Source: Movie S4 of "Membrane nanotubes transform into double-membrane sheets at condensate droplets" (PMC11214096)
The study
The authors use a cell-free model, giant unilamellar lipid vesicles (typically DOPC, DPPC and cholesterol; no proteins) filled with dextran and PEG solution. Raising the outside osmolarity with sucrose draws water out. The interior can then separate into a PEG-rich and a dextran-rich phase, and the excess membrane area goes into protrusions inside the vesicle. They study what shapes this membrane takes where the two liquids meet.

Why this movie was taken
It is one of several time-lapse films following the internal membrane of single vesicles over time. The only label described is a membrane dye (ATTO 647N-DOPE), shown in a black-red-yellow-white colour scale; the polymer solutions appear dark. The large ring is the vesicle membrane. It appears to be a single confocal plane (256 x 256 pixels), as for the related figure; the exact lipid mix and osmolarity step are not stated. The process filmed took about 150 s; no clock is printed. Scale bar 10 µm.

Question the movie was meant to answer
Does the shape of the membrane inside the vesicle change over time, and if so, how?

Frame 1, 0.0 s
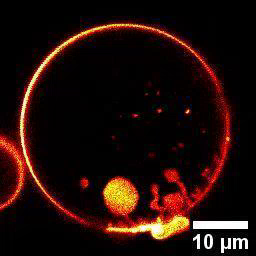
The system is a protein-free giant vesicle, about 38 µm across, whose lipid bilayer encloses PEG and dextran in water. Sucrose outside draws water out, so the volume shrinks while the lipid area stays nearly constant. The spare bilayer moves inward as protrusions connected to the outer membrane. In related PEG-dextran vesicles these are flexible nanotubes, which adhere to the interface between the two liquids when the membrane is partially wetted [PMC6465328]. There, adhesion to the interface competes with bending energy, and a flat double-membrane sheet can become cheaper than many narrow tubes. The movie asks whether the stored membrane changes form over time.

This vesicle has already been deflated enough to store much membrane inside, while its outer membrane stays smoothly round. The dye marks only bilayer, so the evenly filled disc near the wall, about 6.5 µm across, is probably a sheet seen face-on; a hollow vesicle cut through its middle would give a ring. A faint stalk seems to tie it to the wall. Beside it sit a fainter filled disc nearly 4 µm wide and tube-like protrusions with widened ends, so sheets of several sizes seem to coexist with tubes. Small puncta may be tubes crossing the plane. The intense layer along the wall suggests stacked or folded membrane. The liquid interface itself is unlabelled, so its position is inferred.

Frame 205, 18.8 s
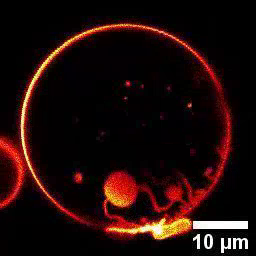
The sheets begin to shrink while the tubes beside them lengthen, which fits sheet membrane being drawn into tube. The large disc holds at 6.5 µm until about 12 s, then narrows to 6.3 µm by 18.8 s and moves about 1 µm away from the wall. Its smaller neighbour narrows too, from nearly 4 to about 3 µm. The large disc's stalk, now plainly a tube, grows from a short post into a long curve and shifts round to the disc's edge, as a slack, flexible tether would. If the tube is about 0.1 µm wide, the area lost from both faces of the sheet could supply some 14 µm of it. The outer ring shows no size change at this resolution.

A neighbouring tube straightens, extends and by 18.8 s meets the disc's opposite edge. It may have joined the rim or come into view there; one plane cannot separate joining from overlap. The other tube's widened tip narrows and fades, probably by leaving the plane.

The disc's dye signal falls steadily from the side away from the wall, leaving the wall-facing part brightest. Bleaching would not be so one-sided, so the sheet is probably tilting or curving out of focus, although its edge stays sharp all round. Thermal motion or gentle flow could drive the bending.

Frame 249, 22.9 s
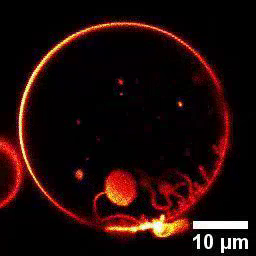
The sheets keep shrinking while the flexible tubes lengthen and writhe within seconds, so sheet draining into tube remains the best reading. The large disc narrows from 6.3 to 6.1 µm, and its tether swings outward into a wide loop about 15 µm long: its junction slides from the wall-facing edge round to the side of the rim, and its base now arches over the intense layer. Such bowing needs a slack tube under little tension. Some of the extra tether may have entered the plane rather than grown, although the lost sheet area could supply about 10 µm of 0.1 µm-wide tube.

The neighbouring tube, which met the disc at 18.8 s, separates from it by 20.2 s and folds into a hairpin, so that contact was probably overlap or touching, not a stable junction. The smaller disc beside it shrinks below 3 µm and blurs as other tubes curve around it; losing area and leaving focus could both contribute.

Several puncta drift the same way by about 1.5 µm, while the vesicle barely shifts, hinting at gentle internal flow in addition to thermal bending.

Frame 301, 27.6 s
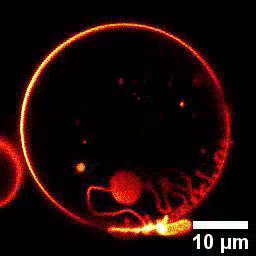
The disc continues to give up area while its tether bows and lengthens, so the membrane is slowly changing type as well as posture. The tether can now be followed from the disc's rim, around a squared-off loop and over a second arch, into the intense wall layer, which suggests it is anchored in that store of folded bilayer. Its visible length rises from about 15 to 19 µm while the disc narrows from 6.1 to 5.9 µm. That small narrowing frees enough membrane, counting both faces, for roughly 14 µm of 0.1 µm-wide tube, so the sheet alone could supply the new length. Hidden lengths entering the plane, or tube fed from the wall layer, could add to it.

The disc's bright wall-facing edge fades until its dye signal is nearly even and its outline rounder, probably because the sheet turned more face-on or shifted in depth. The neighbouring small disc fades among the multiplying, writhing tube segments.

Puncta now move in different directions, some hardly at all, which weakens my earlier suggestion of a shared flow; thermal motion or local recirculation fits better.

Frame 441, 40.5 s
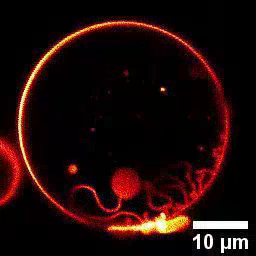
The disc keeps draining as its tether lengthens, so sheet is probably turning into tube. The disc narrows at a steady pace from 5.9 to 5.4 µm while staying round, and the traceable tether lengthens from about 19 to 30 µm. The lost area, counting both faces, is about 9 µm², enough for nearly 30 µm of 0.1 µm-wide tube, so transfer can account for the new length. Tilt would flatten the outline in one direction, which is not seen; a depth shift probably explains the slight dimming, and some tube may have come into focus. The vesicle's diameter is unchanged within error.

The tether buckles as a slack, flexible tube: a shallow dip forms beside the disc by 29.8 s and deepens into a full S-bend by 40.5 s, while the junction slides steadily along the rim from the disc's side back to its wall-facing edge. Such sliding probably reflects a fluid bilayer, through which a tube junction can move, or rotation of the whole disc.

The outer loop swings toward the vesicle wall and fades at its far turn, so it is partly leaving the plane.

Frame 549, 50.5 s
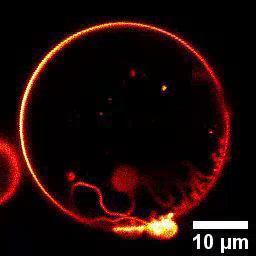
The intense wall store remodels sharply while the sheet goes on shrinking. The store's lobe on the tube-rich side keeps its length until about 43.9 s, then draws back by about 2 µm by 48.8 s and rounds into a compact knob. A dimmer centre inside a bright rim, clearest at 45.5–47.2 s, suggests a curled or hollow fold, so my description of this store as a layer was too simple. Bending energy or adhesion may favour the rounder shape, though rotation of a flattened lobe could look similar. The knob sits on or slightly beyond the vesicle outline, so its connection to the internal membrane is uncertain.

The disc narrows as fast as before, from 5.4 to 4.8 µm, and drifts inward while staying circular. It also dims, which points to a growing depth offset, but its even, unslowed narrowing makes continued loss of membrane to tube likelier than a focus effect alone.

The tether's S-bend sags until it almost touches its own base arch, which flattens, and its junction slides toward the tube-rich side of the disc. The long loops there fade, leaving short, bristle-like segments near the wall, probably because they left the plane.

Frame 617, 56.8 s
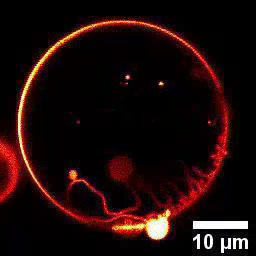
The wall store finishes rounding: its irregular, two-part knob, about 5.4 µm wide, becomes within about 4 s a dense body roughly 4 µm across, and its dimmer centre fills in. Folded bilayers probably pack together to cut exposed edges or gain adhesion, although a rotating flattened body would look similar. The adjoining strip and small inward bud persist, so only part of the store rounds up.

The disc moves almost 2 µm further inward, dims and narrows from about 4.8 to 4.5 µm while staying circular, again at the same pace. That even narrowing argues against tilt; a depth shift can explain the dimming, but steady loss of area to tube is the simpler reading of the size. The tether's last stretch to the disc fades by 56.8 s, which may mean it left the plane rather than detached.

The tether's smooth S-bend turns angular, and its trough meets the base arch, by contact or overlap. The compact membrane body near its outer loop, in view since the start, brightens, and the loop swings up against it around 54.7 s. This looks like contact between separate pieces of stored membrane rather than a new structure.

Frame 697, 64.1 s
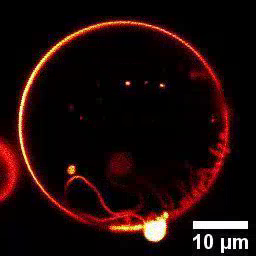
The sheet keeps shrinking, from about 4.5 to 4.2 µm, while the tether relaxes its kinks and the rounded wall store holds its shape. The disc stays nearly circular, dims further and drifts under 1 µm inward; the dimming fits a growing depth offset, while the narrowing continues the earlier pace. A very faint strand beneath it late on may be the tether's missing end, but attachment cannot be confirmed.

The angular bend seen at 56.8 s smooths into a gentle curve by about 59 s, as bending elasticity would do for a slack fluid tube. The tether's trough and base arch run together at 59.2 s, then become traceable as two strands again, and by 62.9 s the arch has risen back against the tether. That favours reversible contact or overlap over fusion.

The knob stays about 4 µm wide, so its rounding has stopped or become too slow to see, and rotation alone looks a little less likely. The compact body, roughly 1.5 µm across, parts again from the outer loop in this plane, so their contact was not a fusion visible here. No tube visibly becomes sheet.

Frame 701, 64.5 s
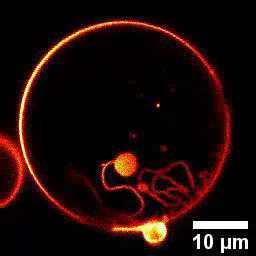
The membrane probably did not remodel here; a jump in the imaging plane within about 0.2 s exposes a different depth of the same network. The disc regains strong signal, the tube-rich side's loops return, and the outer loop's upper turn fades as its compact companion vanishes. The neighbouring vesicle's cross-section changes at the same moment, which no internal process would cause.

The new depth shows the tether still joined to the disc, on the side away from the other tubes, so its fading at 56.8 s was not detachment. It again forms a smooth S-bend, slack under low tension. The disc's signal rises more than fourfold, yet its width stays at 4.2 µm, so being out of focus had not made it look smaller. Its narrowing from 6.5 µm was therefore real: the sheet has probably lost over half its face area. It could instead have curved into a shallow bowl that keeps area while its outline shrinks; one plane cannot tell.

The wall knob's dim centre reappears, so its earlier "filling in" was probably a depth effect. The drawing-in of the lobe still stands, because the store remains short at this depth too.

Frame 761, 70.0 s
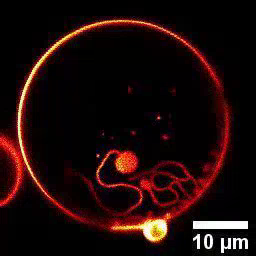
The disc continues to shrink while its tubes bend and reopen, so drainage of sheet into tube goes on. The disc narrows from about 4.2 to 4.0 µm at its earlier pace, still sharp-edged, and dims slightly.

The tether's bend pushes outward, and its junction slides over 1 µm around the rim, away from the wall, as a fluid bilayer or a rotating disc would allow. Its lower end comes into view as a smooth U-turn continuing into the faint outer strand, giving about 30 µm of apparent tube. That strand lies where the inner limb of the tether's outer loop lay just before the plane jumped, so it is probably the same limb seen blurred. The rest of the loop and the base arch would then be out of this plane, and the anchor in the wall store remains possible but unseen.

The neighbouring tubes open from a pinched bundle into rounder loops, probably relaxing their curvature. One strand unhooks and points toward the disc without a clear lasting junction, while the roughly 2 µm patch where the tubes converge persists. The wall knob's rim and dim centre stand out more, favouring a hollow fold.

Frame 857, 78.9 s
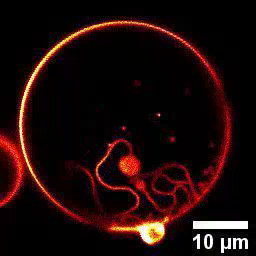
The disc keeps shrinking as its tether lengthens and rearranges, which supports transfer of membrane from disc to tube. The junction slides over the rim to the side farthest from the wall, and the stretch beyond it rises into a hooked arch. The path from disc to lower bend lengthens from about 20 to 25 µm while the disc narrows from about 4.0 to 3.65 µm. If the tube is about 0.1 µm wide, that loss could supply the extra length more than twice over, but so could slack drawn from the U-turn, which drops toward the wall store and fades. The route into the outer strand is therefore harder to follow here.

The tether touches the nearby 2 µm patch at 71.5 s, then separates, again favouring reversible contact over fusion. The patch rounds into a small, filled disc with its own tube, probably the second, smaller sheet, now much reduced. It ends about 1.5 µm closer to the large disc, with faint membrane bridging the gap; a true junction is unproven. The neighbouring tubes keep bending as loops.

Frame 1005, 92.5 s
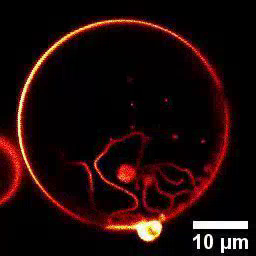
The large disc probably keeps giving up membrane to its tether, the reverse of tube-to-sheet conversion. It shrinks gradually from about 3.65 to 3.1 µm while staying round, evenly filled and bright, while the tether's path from disc to lower bend lengthens by roughly 6 µm. The lost area would make about 18 µm of 0.1 µm-wide tube, so it could easily supply this. Slack entering the plane, or a disc curving into a bowl, remain possible.

The tether's arch rises inward, and its returning limb slides from the disc's far rim to the side facing the small patch. By 92.5 s that limb appears to run past the disc, so its junction is uncertain. The lower end points toward the outer strand at 83.4 and 90.2 s, but into the loop above the wall store at 92.5 s, leaving its route unresolved.

The small patch blurs after about 86 s, probably leaving focus. Among the neighbouring tubes, a Y-shaped meeting persists about 9 s, longer than a chance crossing might; branching or adhesion is possible, but unproven.

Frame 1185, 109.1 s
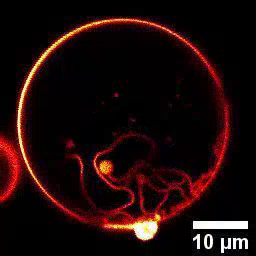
The large disc keeps losing area, probably to its tether, so the evidence increasingly points to sheet turning back into tube. It narrows gradually from about 3.1 to 2.4 µm while staying circular and evenly filled, and moves almost 4 µm into the tether's bend. A 0.1 µm-wide tube could store that area in some 20 µm of length. The dye signal rises, mostly by about 99 s, so loss of focus cannot explain the shrinkage. Curving into a bowl, with more bilayer overlapping in the focal depth, could explain both changes.

From 98 s a faint strand leaves the disc toward the small patch and appears to join the arch's returning limb, clarifying the missing junction. The lower bend repeatedly continues into the outer strand, so that path now looks likelier than an end in the wall-store loop. The traceable tether is roughly 40 µm, if its faint parts are continuous.

The Y-shaped meeting deforms but persists, making a branch or lasting adhesion likelier than a chance crossing.

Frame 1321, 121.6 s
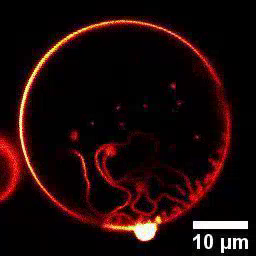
The large disc continues to shrink and now looks like the swollen end of a tube, which fits sheet slowly draining into tube better than tube-to-sheet conversion. It narrows gradually from about 2.4 to 1.8 µm and moves about 3 µm inward, into the crook of its tether. A stalk, clear from 113 s, trails from its wall-facing side and lies along the tether as a hairpin, confirming attachment. The lost area could supply roughly 11 µm of 0.1 µm-wide tube. The disc also dims, mainly after 113 s, which a curling bowl alone would not predict, though defocus could contribute.

The lower bend runs smoothly into the outer strand from 113 to 119.5 s, supporting that route.

Two neighbouring limbs that seemed to end at the wall store become one U-shaped loop by 119.5 s, and it then lifts clear, so they were probably never separately anchored. The three-way meeting survives this bending. More bristle-like protrusions show along the nearby wall, possibly through a small depth shift.

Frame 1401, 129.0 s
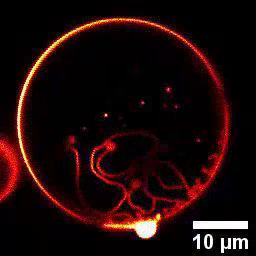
The large disc keeps shrinking slowly, from about 1.8 to 1.6 µm, and now resembles a bulb ending a tube, which still favours sheet draining into tube. Its stalk peels away from the tether and by 126.5 s can be followed through a broad bend toward the place where the neighbouring tubes converge. Meanwhile the tether passes beside the disc, arches over it and descends toward the same region. One tube may therefore loop back to end in the disc, as the strand seen joining disc and arch from 98 s also suggests; my earlier hairpin was at least partly two strands lying side by side.

The small patch resolves into a second bulb on its own stalk. A limb that seemed to join it swings clear by 125.3 s and runs inward, showing that contact was overlap or reversible. The three-way meeting still persists. The outer strand's tip, which hooked beneath a separate 1.5 µm body at 121.6 s, meets it by about 124–125 s and stays with it. A similar body met and then parted from the tether's outer loop at 55–58 s, so chance contact or adhesion is as likely as a bulb-ended tube.

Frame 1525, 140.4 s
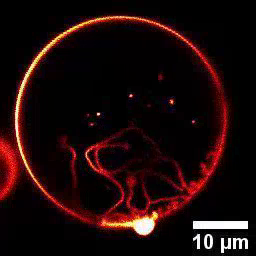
The large disc has almost disappeared into its tube, which continues the slow drainage of sheet into tube. It narrows from about 1.6 to roughly 1.2 µm and ends as a faint swelling barely wider than its stalk. Meanwhile it moves about 3 µm inward from the bend, leaving a straight, clearly tubular stretch behind it. The lost area could supply several micrometres of 0.1 µm-wide tube, although the stalk may also be sliding round its bend. Late dimming suggests some defocus as well.

The second bulb sharpens, and its stalk runs through a U-shaped loop to the three-way meeting, which survives yet more bending and now looks most like a true branch. That stalk crosses the tether until about 132.8 s, then separates, so the two had not fused.

The outer strand's tip moves with its end body until about 137 s, but both then blur, so attachment is possible and unproven; the strand may instead bend out of the plane there. It joins the tether's lower bend most clearly at 132.8 s; the link then fades and the tether points to the wall store, so its anchor remains unresolved.

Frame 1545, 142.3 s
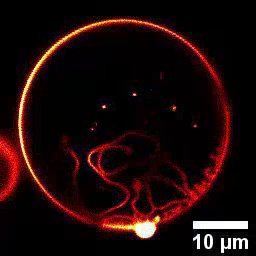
The stored membrane keeps its form over these two seconds, so the slow drainage of sheet into tube does not advance measurably. The large disc remains a faint end swelling about 1.2 µm wide. Its stalk can be followed round a tight loop and back toward the converging tubes, supporting one tube that ends in the former disc. The three-way meeting and second bulb also persist, again favouring a real branch.

The tether's lower bend relaxes from a steep descent at the wall store into a broad curve sweeping along the wall toward the outer strand's base. That revives the outer-strand route, though the strand's lower part is too faint to prove a link.

Short protrusions along the nearby wall resolve into a row of about five, up to 1–2 µm long. They are probably small tubes or folds holding more excess area; because several inner tubes fade meanwhile, a slight depth shift is likelier than new budding.

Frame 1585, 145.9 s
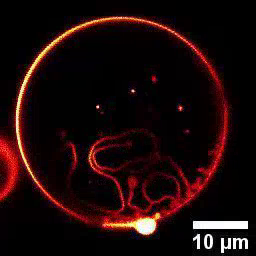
The tube network keeps relaxing its curvature, while any further drainage of sheet into tube is too small to resolve. Beside the wall, a limb that made an angular arch at 142.3 s rounds steadily into a loop about 7 µm wide by 145.9 s, as bending elasticity would favour in a slack tube. The three-way meeting at its base persists as its wall-going limb buckles, again supporting a true branch. The second bulb stays about 1.5 µm wide.

The former disc is now only a faint swelling, about 1 µm wide, at the tip of its tube. That tube and the tether bend together as two nested strands that approach each other near a wall-going limb. This could be a second branch or just a crossing.

The tether's lower bend sharpens at the wall but still turns toward the outer strand's base, with a faint connecting arc near 145.3 s, modestly strengthening that route. Fewer wall protrusions are distinct, probably because of a small depth shift.

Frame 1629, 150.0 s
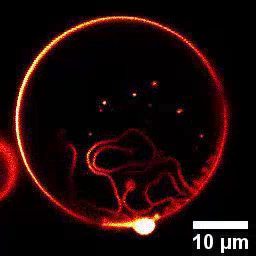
The membrane ends as a branching tube network still bending, with no sheet forming. The loop that had rounded by 145.9 s turns angular within about 1.5 s, so I overread that rounding as relaxation; thermal bending or local flow fits better. The loop's far limb now runs separately toward the wall, so its apparent closure was overlap, while the three-way meeting at its base persists. The second bulb's stalk touches the tether around 147.3 s, parts, then touches again near 149 s, without lasting fusion.

The former disc's tube runs through its bend to a shoulder, where it meets both the returning limb of the tether's arch and a wall-going limb. Because the disc's strand joined that returning limb from 98 s, one spiral tube crossing the wall-going limb is likelier than a root there, though one plane leaves this open. Its tip stays roughly 1 µm wide.

Over the movie, the disc shrank from 6.5 to about 1 µm, favouring sheet draining into tube. Both its faces would fill about 200 µm of 0.1 µm-wide tube. I can trace nearly 50 µm from tip to tether base, plus the outer strand, so the tubes may be wider, or membrane lies out of plane, in the wall store or in the outer membrane.

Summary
The vesicle's lipid bilayer has more area than its deflated volume needs, so the excess is stored inside as flexible tubes, double-membrane sheets and a dense fold at the wall. Adhesion to a liquid interface can favour sheets, while the cost of a sheet's curved edge is expected to favour tubes as it gets smaller.

At 0 s an evenly filled disc 6.5 µm wide, probably a sheet seen face-on, sat near the wall on a short stalk, beside a smaller one. From about 12 s both shrank. By 40.5 s the large disc was 5.4 µm wide and its tether had lengthened to about 30 µm, buckling like a slack tube. The wall fold drew in and rounded at 44–57 s. When the focal plane jumped at about 64 s, the disc became more than four times brighter, yet its width stayed at 4.2 µm. It then shrank to 3.1 µm by 92.5 s, 1.6 µm by 129 s and about 1 µm by 150 s, moving inward and staying round. It ended as a faint swelling on a tube, inside a writhing tube network.

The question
Yes, the internal membrane changes shape: a sheet-like disc shrinks gradually into the end of a nanotube, the reverse of tube-to-sheet conversion. The frames at 0, 40, 70, 109 and 140 s show this best. The unchanged width across the focal jump shows that defocus does not explain the shrinkage. A companion film (Movie S3), apparently of the same vesicle and opening on nearly the same tube layout, shows the tube's end growing back into a sheet more than 6 µm wide, so the change seems reversible.

The movie answers the question clearly on direction, but only partly on mechanism. One plane cannot exclude a disc curving into a bowl mid-course, nor show where all its membrane went: I traced far less new tube than the lost area could make at 0.1 µm width. The outer vesicle looks constant in size, but a 0.3 µm wider diameter, near the limit of what this film can show, would absorb the whole sheet. The liquid interface is unlabelled, so I cannot tell whether lost adhesion, edge energy or tension drives the change.

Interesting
1. The disc's diameter fell at a nearly constant 0.043 µm/s from 12 to 129 s, so its face area was lost in proportion to its rim length, from about 0.4 µm²/s early to 0.1 µm²/s late. That suggests a process acting along the whole rim, such as the edge withdrawing from the interface; a flow limited by the single tube junction might instead remove area at a constant rate. Confidence is moderate. Fast volumetric imaging of discs of different starting sizes, at several solution viscosities, could test it.

2. A three-way meeting of tubes, seen from about 83 s and followed to the end, survived repeated bending, whereas other contacts came apart. It is probably a true branch, although adhesion could mimic one. Confidence is moderate. Super-resolution imaging, or photobleaching one arm and tracking recovery from the others, could distinguish these.

3. The wall fold drew in by about 4 µm from a long lobe to a compact knob, sometimes with a dimmer centre. It could be a hollow fold that exchanges area with the tubes, or a lipid aggregate stuck to the vesicle. Confidence is low. Bleaching the knob would test continuity, and pipette aspiration would show whether its area can be recovered.

